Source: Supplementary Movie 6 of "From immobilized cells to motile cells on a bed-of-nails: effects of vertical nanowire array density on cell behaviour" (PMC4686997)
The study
The authors culture L929 mouse fibroblasts on gallium phosphide (GaP) substrates carrying vertical nanowires about 4 µm long and 80 nm in diameter, at several densities (0.1, 1 and 4 per µm²), with flat polystyrene and flat GaP as controls. They ask how nanowire density affects cell migration, division and shape.

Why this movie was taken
It follows individual cells over a long period on the lowest-density substrate (0.1 nanowire per µm²; substrate inferred from the text's reference to Movie S6, as no label in the frames confirms it). Single panel, label-free phase holographic microscopy with a 633 nm laser; no fluorescent marker. Cells appear brighter than the grey background; imaging noise can come from light scattered by nanowires. The printed clock runs from 00:00:00 to 72:00:00; the frame count fits one image every 5 min, though many frames in the file may be repeats. Time is counted from about seeding. A scale bar is drawn, but its length is not stated.

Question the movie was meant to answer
How do individual fibroblasts behave on sparse nanowires over three days, and do they change position, when and how far?

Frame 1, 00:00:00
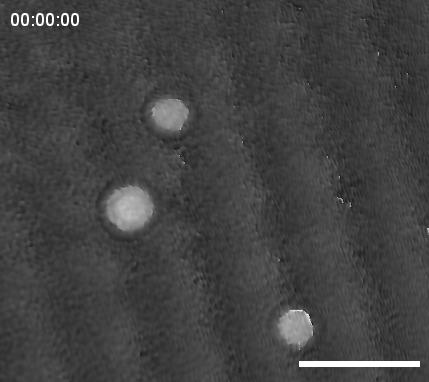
Three L929 fibroblasts have settled on the nanowire substrate and are still rounded, the usual state of cells just after detachment and seeding, before integrin adhesions have formed and actin has pushed out lamellipodia. Each has a compact, nearly circular outline with no visible protrusion. They stand out because the contrast is phase delay, which rises with cell thickness and dry mass. One cell is clearly larger than the other two, perhaps because it is later in the cell cycle, though this frame cannot show that. None touches a neighbour, so the cells' early behaviour should mostly reflect cell and substrate.

A fibroblast normally spreads by actin polymerisation, anchors through focal adhesions, and crawls as myosin contraction pulls the rear free; it rounds up again to divide. At 0.1 wire per µm², wires average roughly 3 µm apart, so a spreading cell would meet many of them yet could probably still reach the flat GaP between. The membrane probably wraps around the wires, which might pin the cell, but neither wires nor membrane contacts are resolved here.

The experiment asks whether such anchoring holds cells in place, and whether they escape by crawling or by loosening adhesion, for instance around division. A single frame cannot yet show movement.

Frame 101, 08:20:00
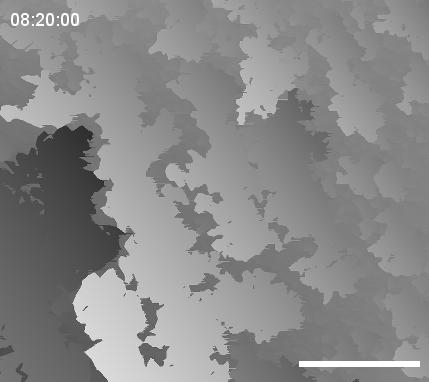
Over the first seven hours the three fibroblasts attach and begin to spread. The large cell and the upper cell first converge: by 01:00 the large one has shifted just over its own diameter and the upper one about 0.8 of its own, and they touch by 01:20. All three cells shift partly in a common direction, so some stage drift may be included, but the amounts and directions differ too much for drift alone; both cells were probably still weakly anchored and could roll or crawl.

The large cell separates and elongates into a spindle by 02:40, then draws out several pointed corners by 05:40 while its centre hardly moves. Its falling phase signal fits flattening. New adhesions, perhaps including membrane around wires, probably now hold these corners under actomyosin tension. The other two cells stay more compact and less polarised, with the lower one ending about twice as far from its start as the upper.

The early contact means neighbours, as well as substrate, may have shaped behaviour, contrary to my first note. At 08:20 phase reconstruction has failed, so the cells' state is unreadable.

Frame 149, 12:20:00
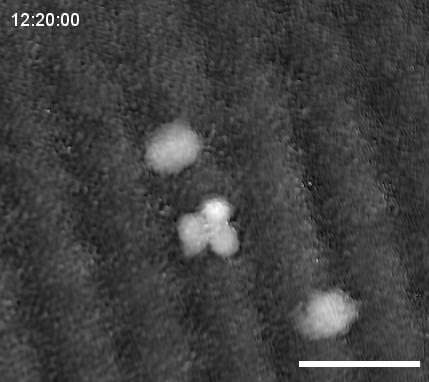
The larger fibroblast enters mitosis and begins to cleave, without leaving its spot. Until 11:00 it stays flat and held at its pointed corners. By 11:40 it has pulled in most of them and its phase signal has risen, as expected when focal adhesions dismantle and cortical tension rounds the cell; at 12:00 it is a smooth sphere. Ten minutes later it bulges into three lobes, and by 12:20 three joined lobes of similar size occupy the same place. A tripolar spindle, probably from extra centrosomes, would direct three cleavage furrows, and L929 cells on longer, denser GaP nanowires have been seen attempting three-way divisions, some of them aborted (PMC4282547). Chromosomes are not visible, so a two-way division distorted by blebs, or a failing division, is equally possible. The cell's large size from the start fits a cell late in its cycle, or one already polyploid, which would argue against the wires as the sole cause.

The upper cell's tail shortens and is gone by 12:20, while its body shifts little. The lower cell moves about half its diameter, mostly after 11:00, away from its thin extension, which is then lost; that looks like a trailing tail released by contraction. Wire anchoring, if present, therefore permits both retraction and slow crawling.

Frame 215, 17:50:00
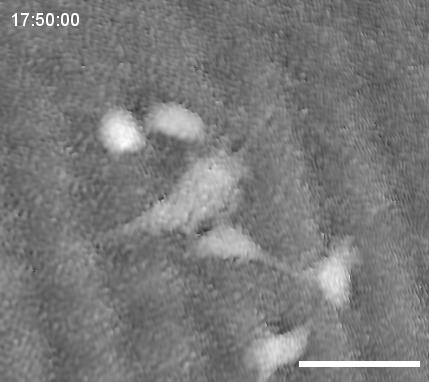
All three original fibroblasts have now been through mitosis, leaving six cells. The large cell's three lobes resolve by 12:50 into two cells, a broad one carrying about 2.4 times the phase signal of the small one. Two lobes probably re-merged when their furrow regressed, which would leave the broad cell binucleate, though nuclei are not visible and an unequal two-way division with blebbing remains possible.

The other two cells divide normally. The lower cell is a smooth sphere at 13:20 and two daughters by 13:50; the upper rounds by 14:10, is two cells by 14:40, and its daughters are still close together at 15:30. The upper cell's mitotic sphere is nearly as wide as the large cell's was, so the large cell was probably just later in its cycle, rather than polyploid. Sparse wires, if present, do not prevent rounding or cleavage.

Displacement follows division. The lower daughters flatten, polarise and end about two mother-cell diameters apart, probably because mitotic loosening of adhesions lets them re-spread elsewhere. The upper pair stay thicker and separate more slowly, to about one mother-cell diameter. The small daughter of the large cell sends a thin process toward one lower daughter, apparently meeting it by 17:00, while the broad cell spreads with little net travel.

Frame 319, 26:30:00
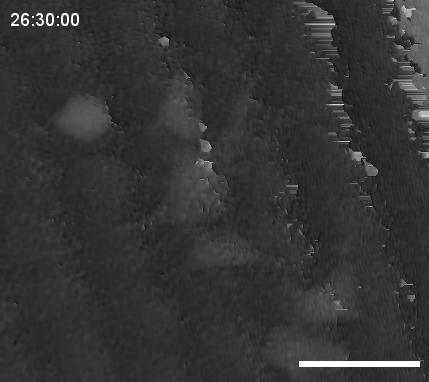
The six fibroblasts spend most of this interval in interphase and put more effort into reshaping than travelling. The broad cell reverses its polarity almost on the spot: its left-hand tail is fully extended by 18:30 and lasts to about 22:00, a process already grows from the opposite side by 21:40, the tail is gone by 23:40, and by 25:00 the new process is about two body lengths long. Microtubules probably support this extension, with adhesions holding its tip, while the cell body, perhaps wire-anchored, does not follow.

The left cell of the upper pair crawls about one diameter away from its sister, mostly by 20:40, then stalls; the sister turns its long axis but barely shifts. This shows that slow moves continue for hours after division. From about 25:50 the same left cell pulls in its corners and retards phase more, and by 26:20 it is a nearly smooth sphere, so it is probably entering mitosis.

The small daughter's process no longer reaches its neighbour by 19:20, so that contact was temporary. The lower sisters stop dispersing and meet at narrow tips by 23:10. At 26:30 degraded phase hides fine processes, but the cell bodies remain nearby.

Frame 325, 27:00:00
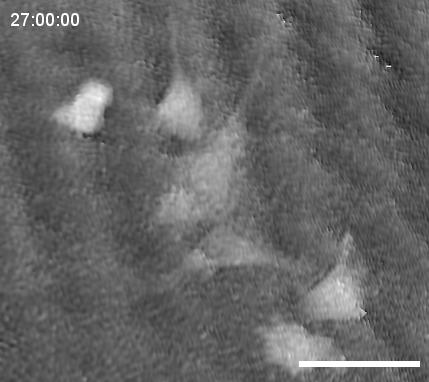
The left cell of the upper pair is beginning to divide, opening the second round of division in this lineage. It is a smooth, compact sphere through 26:50, then by 27:00 it has stretched into two lobes with a shallow waist. A change that fast fits anaphase elongation followed by the actomyosin ring starting to pinch, though chromosomes and ring are not visible and the daughters are not yet separate.

A small point stays on its outer side throughout, probably a retraction fibre or residual adhesion, possibly on a wire. The cell rounds with little displacement; whether its daughters disperse is the next test of the mitotic-loosening idea. Its mother divided at about 14:40, so this cycle took only about 12 hours. Its sister stays spread, so the two are no longer synchronous. The other cells reshape slightly without travelling.

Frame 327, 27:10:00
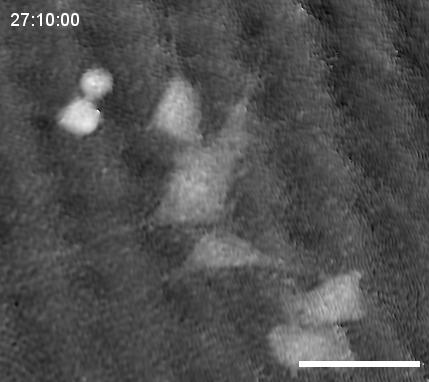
The dividing cell of the upper pair has completed furrow ingression: within ten minutes its shallow waist has deepened into a cleft between two round daughters, bringing the visible count to seven cells. The actomyosin ring probably contracted between the separating chromosome sets. The daughters still meet at a narrow junction where an intercellular bridge would be expected, so abscission cannot be judged. Both remain strongly phase-retarding and compact, consistent with high cortical tension and no re-spreading yet.

They have moved apart along the axis of the earlier elongation, while the pair's midpoint has hardly shifted, so this is cleavage rather than migration. The split is unequal: the lower daughter carries nearly twice the phase signal of its sister, a rough guide to dry mass, so the furrow probably formed off-centre. The lower daughter also keeps the small outer point, so it probably inherits the residual attachment; its sister, with no visible anchor, might be freer to move.

Of the older lower sisters, the upper one no longer shows its thin process and is more angular, suggesting retraction, though uneven phase could hide a thin extension. The other cells make no clear journey.

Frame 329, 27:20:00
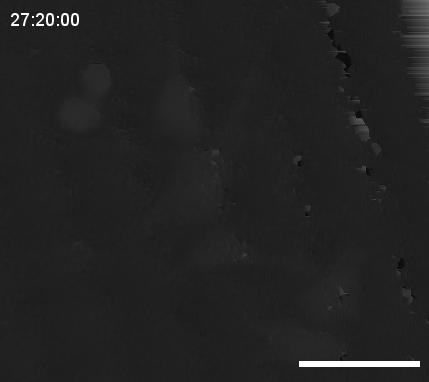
The two new daughters of the upper pair stay rounded and touching ten minutes after their furrow deepened, so they have not yet begun to re-spread or disperse. They still retard phase more than any other cell in the frame, as expected while their cortex remains tense and new adhesions have yet to form. The general loss of signal comes from failed phase reconstruction, not from cells thinning. The cleft between them persists with no sign of reversing, which supports completed ingression, but abscission cannot be judged. The lower daughter's outer point is no longer clear; with contrast this poor, that is not evidence that it has let go of the substrate.

The five older cells remain essentially in place, and their thin processes are too faint to follow. Over this interval division has separated the daughters by only about one daughter-cell diameter, so any escape from the site must come later, probably as they re-adhere and crawl.

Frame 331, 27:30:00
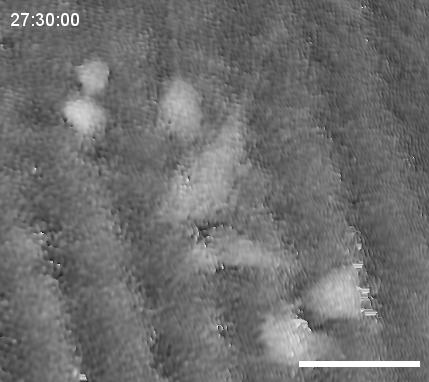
The two newest daughters are still in the post-cleavage pause: 20 minutes after the furrow deepened they remain compact, strongly phase-retarding and separated by a narrow cleft, with their centres no clearly farther apart. Their outlines look slightly less smooth, which might be early blebbing or the first lamellipodia as cortical tension falls, but noise of similar size makes this a guess. The lower daughter's outer point still cannot be confirmed, so neither cell can be called anchored or free.

With phase contrast partly recovered, the older cells prove to have held their places. The broad cell keeps its long axis and tapers into an extension past its upper neighbour, so its polarity has persisted. That neighbour, the dividing cell's sister, looks more oval than pointed, perhaps from retraction, though it has not become a mitotic sphere. The lower sisters stay side by side. All seven cells are accounted for, and none has travelled.

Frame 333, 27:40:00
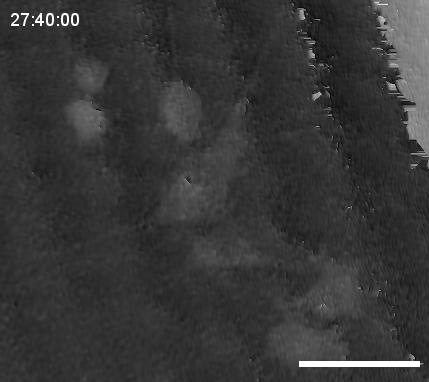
The two newest daughters remain in or near the post-cleavage pause, 30 minutes after their furrow deepened. Both are still compact and in place, with a gap between them that is at most slightly wider. The lower daughter now looks a little longer on the side away from its sister, and the upper one slightly angular. That could be the first re-spreading, with actin pushing the edge outward as cortical tension relaxes, but the shift is only a small fraction of a cell diameter and needs to persist to count.

The five older cells also hold their sites. The broad cell keeps its extension past the upper neighbour, so its polarity persists, and that neighbour remains oval without rounding for mitosis. The lower sisters stay adjacent, with edges too faint to judge any spreading. The abrupt bright region in the upper corner is a phase-reconstruction error, not an arriving cell. Division alone has therefore still not dispersed this pair.

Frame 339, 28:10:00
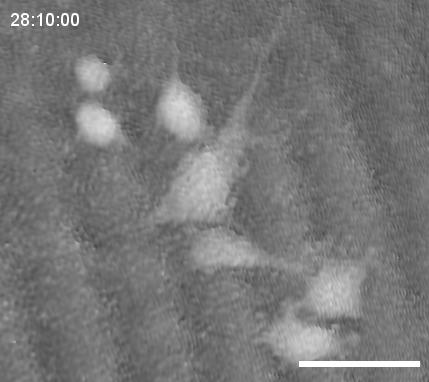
The lower of the two new daughters is probably starting to re-adhere. It gains angular corners by 28:00, and by 28:10 it is oval with a short point on its lower flank, oblique to the division axis, as expected if actin protrusion and early adhesions are breaking its rounded symmetry. The elongation I tentatively noted at 27:40 did not keep its direction. The upper daughter's corner comes and goes, leaving it round again. A clear gap separates them, but they have dispersed little.

The broad cell keeps a very long, thin process past its upper neighbour. By 28:10 its base has narrowed while the body is more compact, suggesting contraction against a held tip rather than travel. Small bumps along the cell's flank might be ruffles or blebs.

The dividing cell's sister is now a compact teardrop with a thin apical process, perhaps retracting before mitosis, though it is not spherical. The upper lower-sister loses one spike and shows another at a different corner by 28:00, so protrusions turn over while its body stays put.

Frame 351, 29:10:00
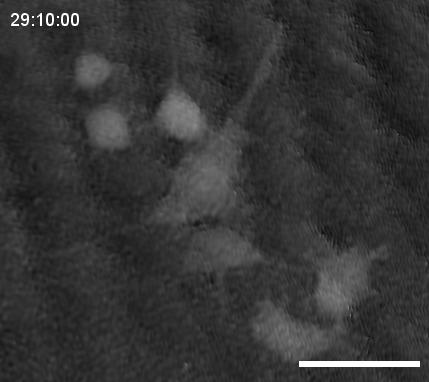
The lower of the two new daughters has begun to leave the division site, but slowly: it shifts about a quarter of its diameter over the hour, toward the side where its short point appeared at 28:10, while its sister barely moves. Protrusion and new adhesion on that flank probably pull it, although it remains compact and is round again by 29:10, so re-spreading has not taken hold. At 28:30 a thin strand joins the pair, 80 minutes after the furrow deepened. It may be the intercellular bridge or a retraction fibre; its disappearance by 28:50 fits abscission but could also be lost contrast.

The broad cell keeps its long process, but the base widens again and the body flattens relative to its rounded neighbours, so the narrowing I read as contraction did not lead to travel. The teardrop cell still has not rounded for mitosis. The small cell's process toward the upper of the lower sisters shortens. Those sisters reshape more: the upper keeps a spike on its outer corner, while the lower curves into a crescent, opening a gap between their bodies without real dispersal.

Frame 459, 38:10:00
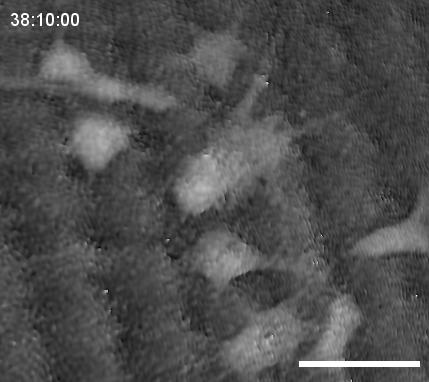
Two more second-round divisions take the count from seven cells to nine, and several daughters then leave the cleavage site. The teardrop cell is compact and strongly phase-retarding from about 30:20 but cleaves only at 32:40, longer than the 90 minutes or so reported for a whole L929 division on polystyrene (PMC4282547). It throws out three or four lobes before settling as two similar cells by 33:20. The upper of the lower sisters cleaves at 33:30, also briefly with an extra lobe. Their cycles lasted about 18 and 20 hours, against 12 for the first. The lobes are probably blebs, and strengthen blebbing as the explanation for the large cell's three lobes, although only that division ended so unequally.

By 35:10 one lower daughter is a spindle, still touching its sister at a narrow neck; it then crawls about 1.5 mother-cell diameters to the field edge, while the sister moves less than half a diameter. Both teardrop daughters leave: one elongates toward and past an older cell, the other shifts about 1.2 diameters the opposite way by 34:30. Fast re-polarisation after mitosis probably allows these escapes. The pair from 27:10 spreads slowly and mostly stays; a thin strand joins it again around 32:20 to 33:00, so its earlier disappearance did not prove abscission.

The broad cell, undivided, grows a side branch by 33:40 and partly retracts its long process by 38:10, remodelling adhesions with little net travel.

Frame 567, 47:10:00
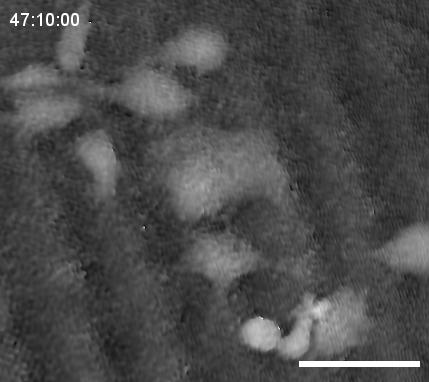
Three more divisions take the visible count from nine cells to about twelve, and several new daughters leave the division site quickly. The two cells I take to be the pair born at 27:10 divide again: the lower rounds by 42:00 and cleaves at 42:40; the upper, which was the smaller at birth, rounds by 44:10 and cleaves at 45:50, giving cycles of roughly 16 and 19 hours. Although that pair itself stayed put, the lower cell's daughters end over one mother-cell diameter apart, one drawing out a long tail from 45:30 and retracting it by 47:10. The upper's also elongate in different directions, consistent with loosened adhesion followed by rapid re-polarisation.

The lower of the first lower sisters, undivided since 13:50, rounds by 45:40 after some 32 hours, whereas its sister had divided after 20. It carries a side lobe for an hour, bulges into several lobes at 46:50, and by 47:10 shows a sphere joined to a curved lobe reaching over its neighbour. This is probably division, though strong blebbing is possible.

The broad cell withdraws its processes and spreads without leaving. Neither it nor its small sister has visibly divided since about 12:50, perhaps because that abnormal mitosis left both with faulty chromosome content.

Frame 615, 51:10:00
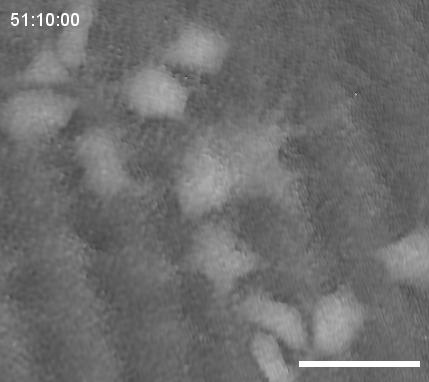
The lower cell's division is now confirmed: the sphere and curved lobe resolve into two compact, touching daughters by 47:50, so blebbing probably explains only the lobe's odd shape. Re-spreading is quick. One daughter has angular corners by 48:30, both retard phase less by 49:10, and by 50:30 they are spindles lying side by side, as expected when cortical tension falls and new adhesions let actin push out along an axis. They swing from end-to-end to nearly parallel, and one reaches the field edge, yet each centre shifts less than about one daughter diameter. Mitotic release therefore permits re-polarisation but does not guarantee long dispersal; crowding by the neighbour may also steer them.

That neighbour extends a thin process toward the edge cell at 48:30 and 50:30, without travelling. Near the upper group, one cell loses its long process and becomes compact, while one of the left pair slides up against the elongated cell. The broad cell alters its extensions in place. About twelve cells remain, with no new division visible.

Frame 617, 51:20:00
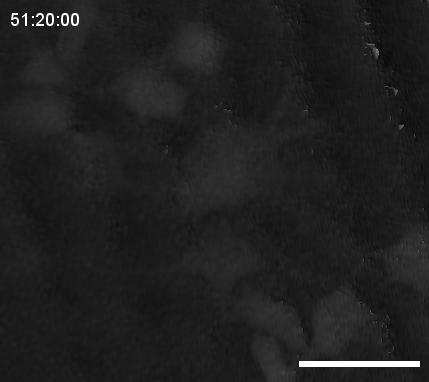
The fibroblasts that can still be traced hold their positions over these ten minutes, with no new rounding, cleavage or dispersal. The two newest lower daughters remain elongated side by side, and the neighbour stays next to them across the same narrow cleft. Their re-polarised shapes have therefore persisted, probably because new adhesions now resist the cortical tension that would round them up again. The two compact cells of the upper group also keep their places and their separation, and neither has become a mitotic sphere.

The field-wide loss of signal is a failure of phase reconstruction, so it does not mean that the cells have flattened, lost mass or died. The broad cell is now only a diffuse patch, and the elongated cell to its left is barely detectable, so their edges and processes cannot be judged, nor can the count of about twelve be rechecked. The right-edge cell seems to taper farther inward, which might be a protrusion, but noise along that edge makes this uncertain.

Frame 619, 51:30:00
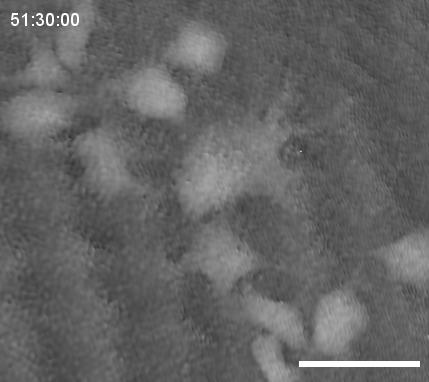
The fibroblasts are still in a stationary, spread phase: with phase contrast largely recovered, all twelve cells can be counted again at their earlier sites, so none was lost, divided or travelled during the signal failure.

The broad cell has a thicker body on one flank and a thin sheet reaching away on the other, probably a lamella held flat by peripheral adhesions, with its dry mass concentrated around the nucleus or nuclei. This asymmetry does not show movement, because its edges were unreadable ten minutes ago. Its small sister remains angular just below it.

The two newest lower daughters keep their elongated shapes and close contact, while their oval neighbour shows no process. The right-edge cell's inward taper is now clear, which supports a real protrusion, although its body has not followed. The two compact upper cells stay blunt-cornered rather than spherical, so neither has clearly entered mitosis.

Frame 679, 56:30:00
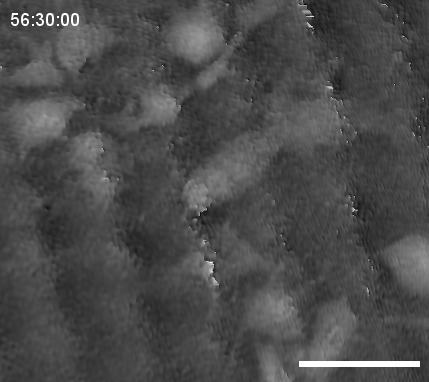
One of the two compact upper cells divides, bringing the visible count to about thirteen. Through 53:10 it is blunt-cornered; by 54:00 it is a smooth, strongly phase-retarding sphere, and by 54:50 it is bilobed, with a side extension that is probably a bleb or an early protrusion. By 55:40 one daughter is a thin spindle reaching past the neighbouring cell, already over a mother-cell diameter from its sister. It gains little more by 56:30, while the sister flattens near the original site. This again fits mitotic loosening followed by quick, unequal re-polarisation.

The broad cell polarises without dividing. It narrows from a fan into a long band as its side sheet withdraws and its far end advances, probably by actin protrusion, but its rear tip barely moves. Held rear adhesions, perhaps on wires, may explain this stretching without escape.

The oval lower cell elongates and flattens from 55:40, and the right-edge cell loses its inward taper. Its protrusion was therefore transient. The small sister is too faint at 56:30 to judge.

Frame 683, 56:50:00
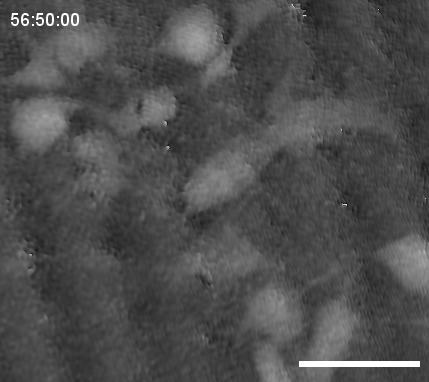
The fibroblasts are redistributing their mass within held shapes rather than travelling, and none divides over these 20 minutes. The broad cell now has a thick, oval body at its rear, leading into a thin band that bends farther toward the right side. Its rear tip has not moved. Actin protrusion probably advances the front while rear adhesions hold the nucleus-bearing body back. How much the front really gained is uncertain, because phase errors crossed it at 56:30.

The small sister is visible again just below as a flat, angular cell, so its faintness was not loss. The newest spindle daughter looks shorter and blunter beside its neighbour, perhaps retracting its inner end, and has not dispersed further. The right-edge cell again tapers inward; its protrusion may therefore come and go, or poor phase hid it at 56:30.

A fine strand lies above the lower cells, probably a thin process, but its owner is unclear. About thirteen cells remain.

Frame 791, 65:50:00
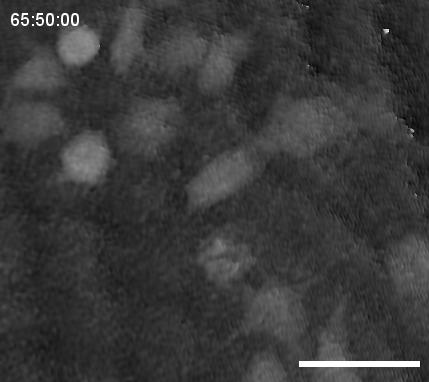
Division again produces the largest displacement. The left cell is a mitotic sphere at 58:20 and two round daughters by 58:40; one flattens there, while the other becomes a spindle about two mother-cell diameters away by 59:40 and about two and a half by 60:40, then settles. The compact top cell cleaves at about 59:10, some 26 hours after its own birth; one daughter stays in view and the other probably leaves past the nearby field edge, so I count about fourteen. By 65:50 one cell of the upper-left pair has become a smooth, strongly phase-retarding sphere, and the cell below the left daughter has nearly rounded, so both are probably entering mitosis.

Of the daughters born around 54:50, the one that stayed curves into a crescent and then becomes compact almost in place; its spindle sister keeps its thin shape beside the top cell for hours before thickening. The broad cell's rear tip still does not move, but a second thick region appears in its front across a narrow neck. Nuclei or cytoplasm may have shifted forward, or what I called one cell may be two overlapping cells; no rounding supports division. Its small sister stays put but compacts and becomes ridged, perhaps from blebbing or vacuoles, so poor health is possible.

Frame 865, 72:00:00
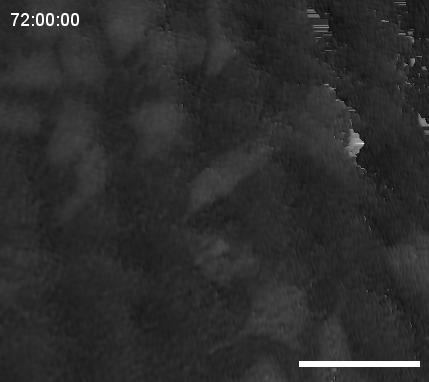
Both rounded cells divide, but their daughters disperse only modestly. By 66:50 the lower sphere is two touching, strongly phase-retarding daughters, and the upper one has elongated into two parts. By 68:00 the lower daughters have re-spread as an inverted V. By 69:00 one is oval and the other has drawn out a tail about two body lengths long, which shortens by 71:00, probably through contraction against weakening adhesions. Their bodies end only about one daughter diameter apart, perhaps because neighbours crowd them. One upper daughter stays in the group; the other is lost near the field edge, so the count is about fifteen or sixteen.

The broad cell's rear does not move, and the narrow neck persists, leaving one cell or two unresolved. Its ridged small sister neither travels nor divides.

At 72:00 failed phase reconstruction hides detail. Over three days, the largest rapid moves mostly followed division, consistent with mitotic loosening, but wire anchoring itself was never visible.

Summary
L929 fibroblasts crawl by coupling actin protrusion to adhesion and myosin contraction, and largely let go of the substrate to divide. Three rounded cells settle at 00:00; the large one shifts just over its own diameter by 01:00 as the upper one comes to meet it, before either is firmly spread. They then flatten, and by 15:00 all three have been through mitosis, making six cells. The large cell's mitosis is abnormal, passing from a sphere through three lobes at 12:20 to leave a broad and a small cell. Between divisions, cells extend and retract long processes while their bodies mostly stay put; the broad cell does this without an evident further division. Later divisions, from 27:00 onward, bring the count to about twelve by 47:10 and fifteen or sixteen by 72:00. Many daughters re-polarise within an hour or two and some move away quickly, though the 27:10 pair stays compact and close. Mitotic loosening of adhesions probably permits these moves. Nanowires and adhesions are never resolved.

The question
The movie answers this partly. Fibroblasts attach, reshape, divide and change position in short episodes. Early shifts reach about one cell diameter (00:00 to 01:00), some of it perhaps drift. The largest rapid moves follow mitosis: about two mother-cell diameters between lower sisters (14:10 to 17:50), over one by each teardrop daughter or about that (32:40 to 35:00), about 1.5 by a lower daughter (33:30 to 38:10), and separation of about 2.5 by a spindle (58:20 to 60:40). Exceptions matter: the 27:10 daughters barely disperse by 29:10, and the left cell of the upper pair crawls slowly for hours, ending about 1.7 mother-cell diameters from where it was born by 22:10. Distances are only relative, since the scale bar's length is unstated. The same three cells appear in a companion movie labelled 0.1 wire per µm², which confirms the substrate. In the first 20 hours, most drawn tracks there span distances similar to those on polystyrene, but two polystyrene tracks are clearly longer. With about ten tracks each, and one crop followed here, this movie cannot show that sparse wires restrict movement.

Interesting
First, the large cell's three-lobed mitosis (12:10 to 12:50) may have been multipolar with furrow regression: its products share phase signal about 2.4 to 1, and neither visibly divides again in some 59 hours. Three-way and aborted divisions are known in L929 cells on longer, denser GaP nanowires (PMC4282547). Against this, later divisions also throw out extra lobes (32:40, 33:30, 46:50) and still end as two cells, so blebbing is a real alternative. I am fairly sure of the lack of division, though the broad cell may be two overlapping cells, but unsure of the cause. Histone and centrosome reporters, comparing flat GaP, would test it.

Second, sisters often disperse unequally: one becomes a spindle and leaves while the other stays, although both teardrop daughters left. Inherited adhesions might explain this, but the 27:10 daughter that seemed to keep an attachment moved more. Confidence is moderate; live paxillin and membrane labels with visible wires would test it.

Third, cycle length varies from about 12 to 33 hours, even between sisters: 12 and 18 in the upper pair, 20 and 33 in the lower pair, 16 and 24 in a later pair. Mass at birth might contribute, since the 27:10 daughter with about half the phase signal took three hours longer, but sisters born equal also differ. Contact with wires is another guess. The timing is fairly secure, the cause is not. FUCCI reporters and lineage tracking across wire densities would separate these.

